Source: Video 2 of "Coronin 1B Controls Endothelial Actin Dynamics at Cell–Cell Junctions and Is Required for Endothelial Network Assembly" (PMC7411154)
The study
The authors study the actin-binding protein coronin 1B (Coro1B) in cultured endothelial cells, and its relation to the actin cytoskeleton and to cell–cell junctions based on the adhesion molecule VE-cadherin (VEcad).

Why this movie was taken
It is part of the basic live description of the two proteins in untreated cells. Human umbilical vein endothelial cells (HUVECs) in a subconfluent monolayer were transduced with VEcad-mCherry and then transfected with Coro1B-GFP, and filmed on a spinning-disk confocal microscope (63× objective, 37°C, 5% CO2). Three panels, left to right: Coro1B-GFP (green), VEcad-mCherry (red, reports VE-cadherin), and the merge, in which two neighbouring cells are labelled Cell 1 and Cell 2. The printed clock runs from 00:00 to 19:40 min over 60 frames, so about 20 s per frame. A scale bar is drawn, but its length is not stated for the movie (the related figure uses 5 µm).

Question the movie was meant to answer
Where are Coro1B and VE-cadherin at the border between the two cells, and how do their distributions change over time relative to each other?

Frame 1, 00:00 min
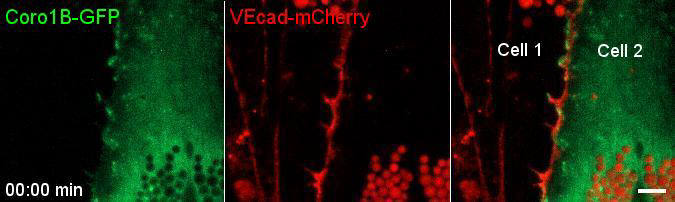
Two endothelial cells share a border held together by VE-cadherin, whose extracellular domains bind between the cells while its tail connects through catenins to actin. In other endothelial studies, small Arp2/3-driven lamellipodia push across such borders, overlap the neighbour and seed new VE-cadherin adhesions. Coro1B binds actin filaments and Arp2/3 and helps turn over branched networks, so the movie asks whether it marks these protrusions and how VE-cadherin follows.

Only Cell 2 visibly expresses Coro1B-GFP, so Coro1B at the border can be assigned to Cell 2; VEcad-mCherry cannot be assigned to either cell with certainty.

At the start the junction is intact but uneven: VE-cadherin forms a nearly continuous line with thicker nodes and pointed spikes directed toward Cell 1, a shape that suggests local pulling or remnants of earlier protrusions. Coro1B is diffuse through Cell 2's cytoplasm and concentrated in short arcs and patches along its edge. Some overlap VE-cadherin, while others, including one at a spike's tip, extend slightly to its Cell 1 side, probably as small actin-rich protrusions. Round VEcad-mCherry-filled bodies in Cell 2 exclude Coro1B; they are probably large endosomal or lysosomal compartments rather than adhesions. One frame cannot show whether any patch is advancing or retracting.

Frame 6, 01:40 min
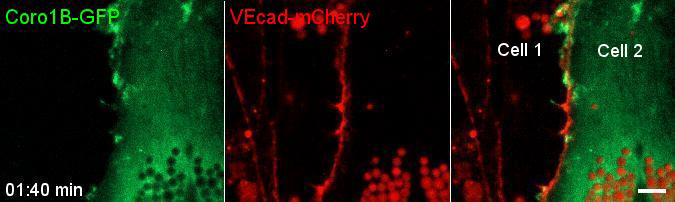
Cell 2 sends out a burst of small actin-rich protrusions along the upper border, and the middle lobes last only about a minute. Coro1B builds up from thin arcs into bright lobes by 00:40 to 01:00, mainly on the Cell 1 side of the VE-cadherin line, so Cell 2 is probably pushing branched-actin lamellipodia over or under its neighbour. By 01:20 the middle lobes have faded, while a patch below them and the uppermost accumulation persist to 01:40. VE-cadherin already widens and becomes beaded within the lobes at 01:00, then stays broad and faint as Coro1B fades. It therefore spreads with the protrusion and outlasts it, which fits molecules spread through a membrane overlap, although a tilted junction could look similar.

Lower down, the large VE-cadherin spike loses most of its Coro1B tip by 00:40, then shortens to a blunt node as neighbouring spikes shrink and the junction smooths. This fits remnants of earlier protrusions being drawn back, perhaps by actomyosin tension. A weak Coro1B spot stays at its tip, and at 01:40 a thin Coro1B-positive process extends there toward Cell 1, so a fine protrusion probably survives. Coro1B also flares briefly at the lowest visible border at 00:40 and gathers in patches inside Cell 2's border, so it is not confined to the upper edge.

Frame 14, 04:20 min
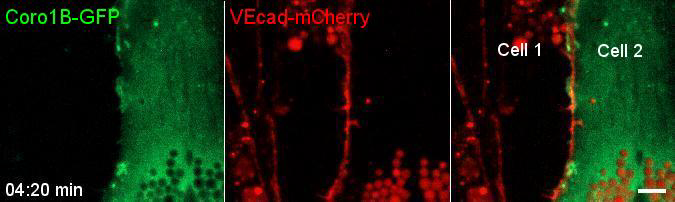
Cell 2's protrusive activity dies down along the upper border, and most of the junction it leaves behind tightens into a thinner, straighter line. Coro1B lobes still project toward Cell 1 at 02:00, then shrink. As they shrink, VE-cadherin in the upper stretch forms a broad, mesh-like band from 02:20. Coro1B does not leave it completely: it outlines a loop of the mesh at 02:40 and runs as a short stripe along its Cell 1 side at 03:20 to 03:40. The lower part of the band narrows by 04:00, but the part near the top stays broad. Similar VE-cadherin plaques form where lamellipodia overlap the neighbour in other endothelial studies, then cluster back into the junction as the lamellipodia retract (PMC5738342), so this is probably an overlap adhesion. That strengthens this reading over a tilted junction. Clearance by endocytosis could contribute to the narrowing.

Protrusion moves rather than stops: Coro1B flares briefly at the lower border at 02:20 to 02:40, and by 04:20 a patch is growing above that site and a shallow lobe has formed midway.

The thin VE-cadherin spike toward Cell 1 outlasts its Coro1B, so it did not become a broad protrusion. By 04:00 another spike points into Cell 2 without clear Coro1B enrichment; Cell 2 may be pulling it inward, or unlabelled Cell 1 pushing it.

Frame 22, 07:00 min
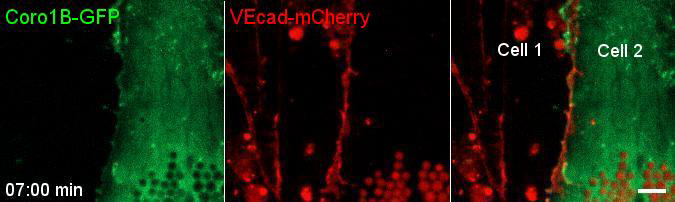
Cell 2 builds Coro1B at two separate sites, and VE-cadherin broadens at both, sooner at one than at the other. At 04:40 a midway lobe bulges toward Cell 1, while the lower patch lies mostly on Cell 2's side of the line, with only its lower part crossing it. By 05:20 both have largely disappeared, the lower one leaving a faint oval. In the middle, VE-cadherin begins to widen under the lobe at 04:40 to 05:00, opens into a looped band after Coro1B has gone, and mostly narrows again by 07:00. The lower junction fans out only after its patch fades, and the fan persists, with a short Coro1B arc along its Cell 2 side by 07:00. VE-cadherin can thus start spreading during a protrusion or after it, but in both places it outlasts Coro1B. This fits actin-driven membrane overlap seeding adhesion, as other endothelial work describes.

Around 06:40 Coro1B flares again along the upper border, on the Cell 1 side of the broad, dim VE-cadherin band left there earlier, and is shrinking into patches by 07:00. Cell 2 may be protruding again from an overlap that had not yet been gathered in.

The earlier spike into Cell 2 has gone by 06:40; another has formed higher up, again without clear Coro1B, so these spikes probably arise by pulling or from Cell 1.

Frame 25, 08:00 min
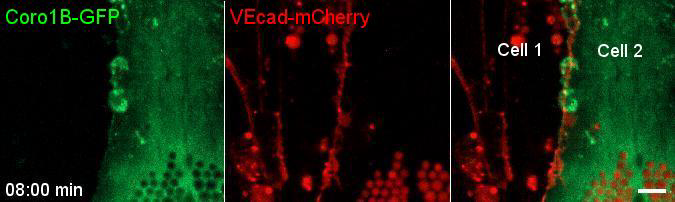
Cell 2 starts a new round of protrusion just below the upper flare, and Coro1B now outlines rounded structures instead of filling a lobe. Two spots on the Cell 1 side at 07:20, with a patch inside Cell 2, grow by 07:40 into two adjoining rings that straddle the VE-cadherin line. By 08:00 the lower ring's brightest part has shifted to the Cell 2 side, while the upper one still bulges toward Cell 1. Branched actin may be remodelling around the rim of a small membrane overlap, then moving inward as it retracts; a ring closing around a tiny gap is also possible. VE-cadherin stays thin through the rings, so no plaque has formed there yet.

Just below, a broad, faint VE-cadherin patch on Cell 2's side contracts into a compact one with little Coro1B. The lower fan loses its Coro1B arc by 07:40 and becomes an open mesh by 08:00, again showing that VE-cadherin adhesion outlasts Coro1B.

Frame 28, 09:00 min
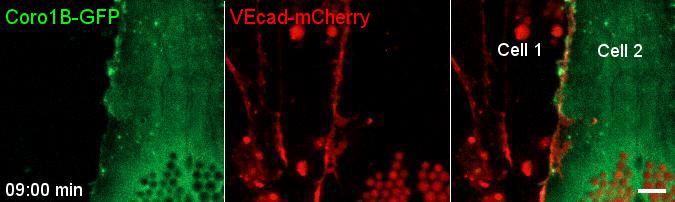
Cell 2's lower Coro1B ring expands before it collapses, so it was not simply retracting, as I suggested earlier. By 08:20 it spreads to both sides of a still continuous VE-cadherin line, reaching farther into Cell 2 while a lobe bulges toward Cell 1. That argues against a ring closing around a gap and fits a patch of branched actin growing outward and being dismantled behind its front. By 08:40 most of the Coro1B has gone, leaving a thin rim and a bright spot at the upper ring's site; by 09:00 only a shallow bulge and small spots remain.

VE-cadherin forms no clear plaque across the ring's footprint. Instead, the compact patch below extends into Cell 2 as a spike along the lobe's lower edge, persisting after Coro1B fades. Unlike earlier inward spikes, this one borders Coro1B, so actin remodelling in Cell 2 may help shape it, although pushing by Cell 1 remains possible. The lower VE-cadherin mesh also sends arms into Cell 2 with little Coro1B.

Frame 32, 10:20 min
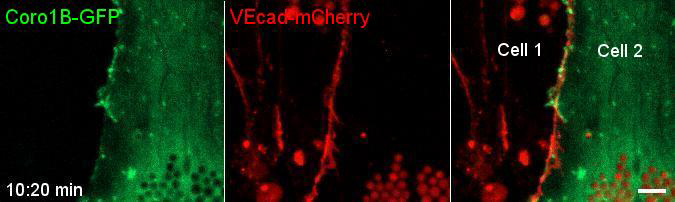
Cell 2 now gathers Coro1B, probably on branched actin, along the inward VE-cadherin spike itself, then protrudes toward Cell 1 from the spike's base. At 09:20 a Coro1B arc lines the spike to its tip. By 09:40 Coro1B has gathered in a bright patch at the base, while the spike becomes short and blunt. The patch bulges toward Cell 1 at 10:00 and by 10:20 has become a pointed process beneath a small ring, as an arc again follows the thin spike. This strengthens a role for Cell 2's actin in shaping this spike, so inward spikes are not all Coro1B-poor. VE-cadherin shows a faint loop near the ring, possibly new overlap adhesion.

Lower down, the VE-cadherin mesh fills in, holding two small Coro1B spots at 09:20, then narrows by 10:20 with little Coro1B, so adhesion is again gathered in after Coro1B activity has ended.

Coro1B also builds into a ragged patch deep in Cell 2 from about 09:40 to 10:00, without matching VE-cadherin; Cell 2 therefore also assembles Coro1B-rich structures, perhaps ruffles or endosomal actin, away from the junction.

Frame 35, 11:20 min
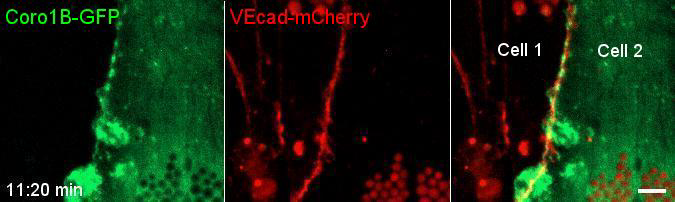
Cell 2 enters its strongest burst of Coro1B accumulation so far, probably marking branched-actin assembly, in three neighbouring areas. At the base of the inward spike, Coro1B thickens into a patch by 10:40, as the VE-cadherin spike disappears. By 11:20 it has spread down and into Cell 2 as a large, hollow patch, only its outer edge reaching the junction. As in the earlier ring, actin is probably assembling outward and being dismantled behind the front.

At the lowest visible border, Coro1B appears at 10:40 and by 11:20 fills a broad lobe straddling a still continuous VE-cadherin line. The line there shifts toward Cell 1 by about half a scale-bar length in this minute, faster than before the lobe appeared, so Cell 2 may be pushing the junction forward, although Cell 1 could be retracting. VE-cadherin has not broadened beneath the lobe; if the earlier cycle holds, a plaque should follow.

The deep patch peaks around 11:00 and then fragments, without matching VE-cadherin. Between the two border sites, the older VE-cadherin mesh opens, then narrows, leaving short spikes into Cell 2.

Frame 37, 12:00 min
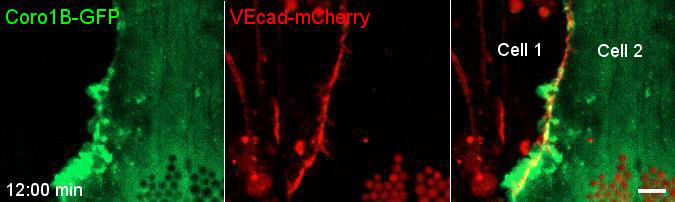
Cell 2 now concentrates its Coro1B, and probably its branched actin, in the lowest lobe, which advances toward Cell 1 and spreads up along the border while the neighbouring patches come apart. The lobe is densest at 11:40. By 12:00 it has reached the bend in the junction, where its Coro1B extends farther over the Cell 1 side, while the Cell 2 side opens into a loop. As in the earlier ring and hollow patch, actin is probably assembling at the front and being dismantled behind it; coronins are known cofactors for cofilin, and Coro1B removes Arp2/3 from branches in other cells (PMC3648575).

The hollow patch at the old spike base fades to an outline by 11:40, then leaves spots along the junction; the deep patch disperses. Higher up, a small hooked protrusion appears by 11:40 and becomes a hollow triangle pointing toward Cell 1.

VE-cadherin stays a narrow line beneath the large lobe, without the expected plaque, and shows only faint, fine teeth under the triangle. Coro1B is still present at both, so this does not yet test the earlier sequence. The line beside the large lobe keeps moving toward Cell 1, by about a quarter to a third of a scale-bar length in 40 s, so the lobe extends past the junction while the junction also moves with it. Pushing by Cell 2 or withdrawal by Cell 1 could cause this.

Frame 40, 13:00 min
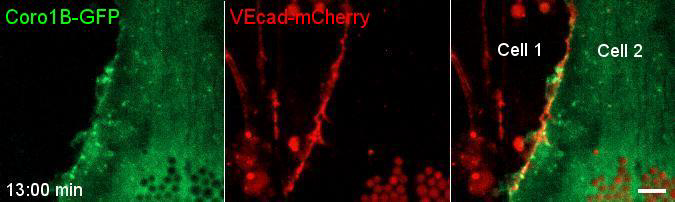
Cell 2 dismantles its large Coro1B-rich lobe in under a minute, while VE-cadherin still holds the border together. The lobe remains dense at 12:20, with a blunt front reaching over Cell 1's side and the loop on the Cell 2 side breaking up. By 12:40 Coro1B has drawn back to a band along the junction, leaving faint loops on the Cell 1 side. By 13:00 only spots and a thin curved process remain. Disassembly of the network, membrane retraction or both could explain this; Coro1B alone cannot show how far the membrane withdrew.

VE-cadherin remains a narrow, continuous line across most of the footprint, and the bend beside the lobe straightens. The spiky node at the lobe's upper end was there before the lobe reached it, with a round VE-cadherin body resting on its Cell 1 side, so it is not clearly new adhesion. With Coro1B just gone, a broad plaque could still follow, but one has not appeared.

Higher up, the smaller triangle behaves differently. VE-cadherin spreads into a fine mesh on its Cell 1 side at 12:20, while Coro1B is still there, and stays broad as the triangle shrinks to an outline by 13:00. The small protrusion thus gains overlap adhesion sooner than the large one, so protrusion size alone does not seem to predict it.

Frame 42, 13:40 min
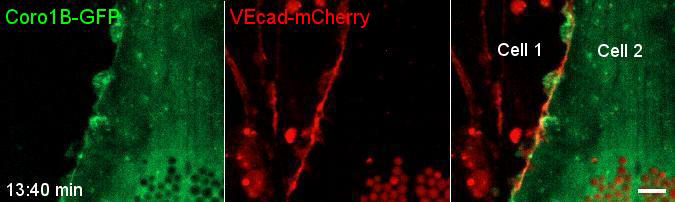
Cell 2 shifts its Coro1B activity from the lower border to three small sites higher up. At the top, Coro1B appears along the edge by 13:20 and swells into a lobe toward Cell 1 by 13:40. At the former triangle it shrinks to spots, then rebuilds as a rounded lobe, so this site protrudes repeatedly. Midway, a new Coro1B arc hooks into Cell 2 beside a small VE-cadherin loop with a dark centre, visible since 13:00; actin may be remodelling a membrane fold or tiny gap there, but the images cannot distinguish these.

The large lower lobe is now dismantled to a thin edge and a faint remnant toward Cell 1. VE-cadherin stays a continuous line there, and its node and spikes loosen into a faint fringe on both sides. Just below the node a small VE-cadherin patch spreads toward Cell 1 by 13:40, beside the Coro1B remnant. This is probably a delayed overlap adhesion, covering far less than the lobe did. A VE-cadherin loop also borders the renewed triangle-site lobe and is widest as that lobe peaks, so it may combine adhesion from the previous protrusion with new spreading. Coro1B activity therefore does not fix how much VE-cadherin spreads, or when.

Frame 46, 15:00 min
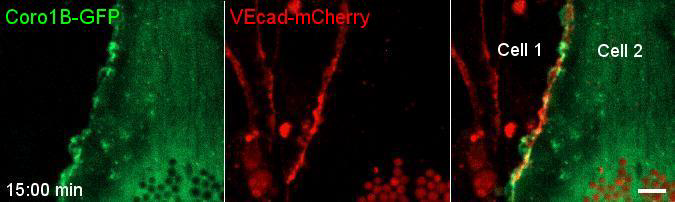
Cell 2's protrusion at the triangle site collapses, leaving VE-cadherin in its place, before Coro1B rebuilds lower down. The lobe loses most of its Coro1B by 14:00, shrinking to a faint ring at 14:20, while VE-cadherin still fills its outline; this overlap then narrows by 15:00. At the top, the Coro1B lobe thins at 14:00, rebuilds by 14:40 over a broadened VE-cadherin patch, and breaks into compact spots by 15:00. Midway, the Coro1B hook becomes a straight spike into Cell 2 and is gone by 14:40, leaving a thickened, knobby VE-cadherin stretch.

At the large lobe's former upper end, the VE-cadherin patch toward Cell 1 persists with weak Coro1B from 14:00 to 14:40. By 15:00 Coro1B forms a small ring on that patch as VE-cadherin shrinks back, so overlap adhesion may become a platform for renewed protrusion. Just below, Coro1B rebuilds along VE-cadherin.

Coro1B patches also form inside Cell 2 without VE-cadherin. The round VE-cadherin body that has rested on the Cell 1 side of the junction for several minutes stretches at 14:00 and stands separate by 14:40. It may be an endosome or a membrane fold, but the sequence does not show it budding from the junction.

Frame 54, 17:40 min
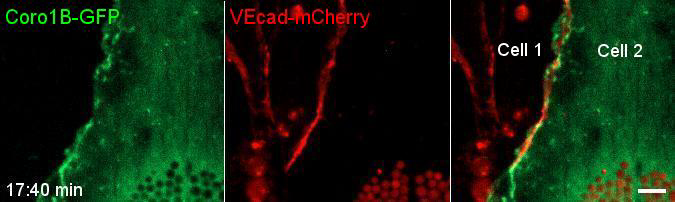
Cell 2 protrudes again from the existing overlap adhesion on the lower border, then gathers it into a straight junction. The small Coro1B ring collapses by 15:20, a weak lobe remains there at 15:40, and the knobby VE-cadherin line smooths by 16:00. VE-cadherin then spreads toward Cell 1 as a faint band at 16:00 to 16:20, as Coro1B there falls to a minimum. By 16:40 the band is a mesh with Coro1B along its outer rim. Coro1B covers the band at 17:20, with a bright spot toward Cell 1; by 17:40 both proteins have narrowed to a line. This supports the platform idea: one protrusion leaves an overlap and the next rises from it, so a given VE-cadherin band can be both after one Coro1B pulse and before another. Straightening suggests actomyosin tension, which these markers do not report.

The junction's lower end withdraws along Cell 2 by about half a scale-bar length between 15:00 and 17:40, while a thin Coro1B-marked edge of Cell 2 still continues below it. Cell 1 is probably pulling in its narrow end. A Coro1B lobe peaks beyond that end around 16:20 and thins, so Cell 2 also protrudes where no junction is detectable. Coro1B also flares inside Cell 2 at 15:20 and is largely gone by 16:00, without VE-cadherin.

Along the upper border, Coro1B forms lobes from 16:20, then rings and loops, as VE-cadherin broadens, probably a new overlap.

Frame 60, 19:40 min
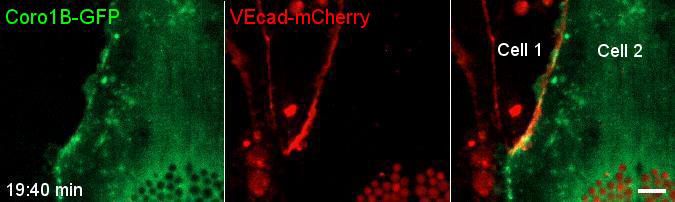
Cell 2 makes a final strong protrusion at the free lower end of the VE-cadherin line, but the junction keeps withdrawing from that end. A dense Coro1B lobe appears there by 18:00 and opens into a ring toward Cell 1 by 18:20. The ring thins to a faint loop around a persistent dense base by 19:00, then largely disappears by 19:20, again suggesting actin dismantled behind its front.

VE-cadherin does not fill the lobe. It thickens into a wedge beside it at 18:20 to 18:40, while Coro1B is still high, and narrows by 19:00. This may be adhesion spreading alongside the protrusion, but round VE-cadherin bodies lay just there at 18:00 and may supply part of the diffuse signal. The line's lower end retreats by another half scale-bar length between 17:40 and 19:20 and swings toward Cell 1's opposite border. Cell 1's narrow end is probably retracting, which would leave the lobe no stable partner surface.

As the lobe collapses, Coro1B curves into Cell 2 beside a small VE-cadherin bulge, possibly a retracting fold, and patches brighten deeper inside without VE-cadherin. Along the upper border, Coro1B flares at 18:00 and fades as VE-cadherin narrows; at 19:40 a new shallow lobe rises midway, so the cycle is still running. The bright VE-cadherin body on Cell 1's side at 19:40 resembles one that sat nearby until 17:20, so it has probably moved or returned to focus rather than just formed.

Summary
VE-cadherin holds the two endothelial cells together while Cell 2 repeatedly builds and dismantles Coro1B-rich, probably Arp2/3-branched, actin along the border. Most protrusions last one to two minutes and reach toward Cell 1. VE-cadherin often broadens into a band or mesh with or after them, then narrows, which fits membrane overlap forming adhesion that is gathered back into the junction, as described for junctional lamellipodia in other endothelial work (PMC5738342).

Early activity along the upper border (00:40 to 02:00) was joined and followed by VE-cadherin bands (01:00 to 03:20), and the cycle recurred at two sites from 04:40 to 07:00. Coro1B rings expanded at 07:40 to 08:20. The strongest burst peaked at 11:20 to 12:20 and collapsed by 13:00; the border beside it moved toward Cell 1, but only limited, delayed VE-cadherin spreading followed (13:40 to 14:40). Later, a new protrusion rose from an existing overlap (16:20 to 17:20). From about 12:20 to 19:20 the junction's lower end withdrew by about one and a half scale-bar lengths while Cell 2's internal bodies stayed in place, so Cell 1 was probably retracting its narrow end. A protrusion there (18:00 to 19:00) did not stop this. The spiky starting junction became smoother.

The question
The movie answers the question partly. VE-cadherin forms a persistent line at the border, whereas Coro1B appears there transiently in arcs, lobes and rings. They overlap along the line, but Coro1B often extends to either side (11:20, 13:40). VE-cadherin begins to broaden with Coro1B (01:00, 04:40 to 05:00, 12:20) or after it (06:00, 13:40), and usually stays broad as Coro1B leaves. No episode clearly shows VE-cadherin first: the band at 16:20 came between two Coro1B pulses at the same place. Along the whole border the coupling is weak, strongest with no delay and, lower down, with VE-cadherin 20 to 40 s later. In zebrafish vessels, F-actin and VE-cadherin are likewise both spread through junction-based lamellipodia at their start (PMC6119192). Some Coro1B structures had no matching VE-cadherin. Causation remains open because this is one border, Coro1B is visible only in Cell 2, VE-cadherin cannot be assigned to either cell, and actin, Arp2/3 and membrane are unlabelled here. In the study's companion movie, bright Coro1B is enriched for LifeAct, which supports actin-rich protrusions but does not show that the actin is branched.

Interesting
1. Coro1B lobes often hollow into rings (07:40 to 08:20, 11:20 to 12:00, 18:00 to 18:20). Branched actin may assemble at the rim while Coro1B and cofilin dismantle it behind. The shape is clear; the mechanism is moderately likely. Imaging Arp2/3 and a membrane marker with LifeAct, with Arp2/3 inhibition or Coro1B depletion, would test it.

2. Protrusion size did not predict VE-cadherin spreading: the largest lobe left only a small patch, a smaller one above it gained a mesh within 20 to 40 s (12:20), and the lobe at the junction's lower end left no lasting extension. Available Cell 1 membrane or cadherin may limit adhesion, especially where Cell 1 seems to withdraw. This is tentative. Different VE-cadherin colours in each cell, plus volumetric imaging, would show whether overlap formed.

3. Coro1B patches flared inside Cell 2 without matching VE-cadherin (10:00 to 11:20, 15:20, 19:40). They could be dorsal ruffles, endosomal actin or cell–matrix structures. Their occurrence is clear; their identity is not. Endosome, membrane and paxillin markers, with TIRF for the basal surface, would distinguish these.

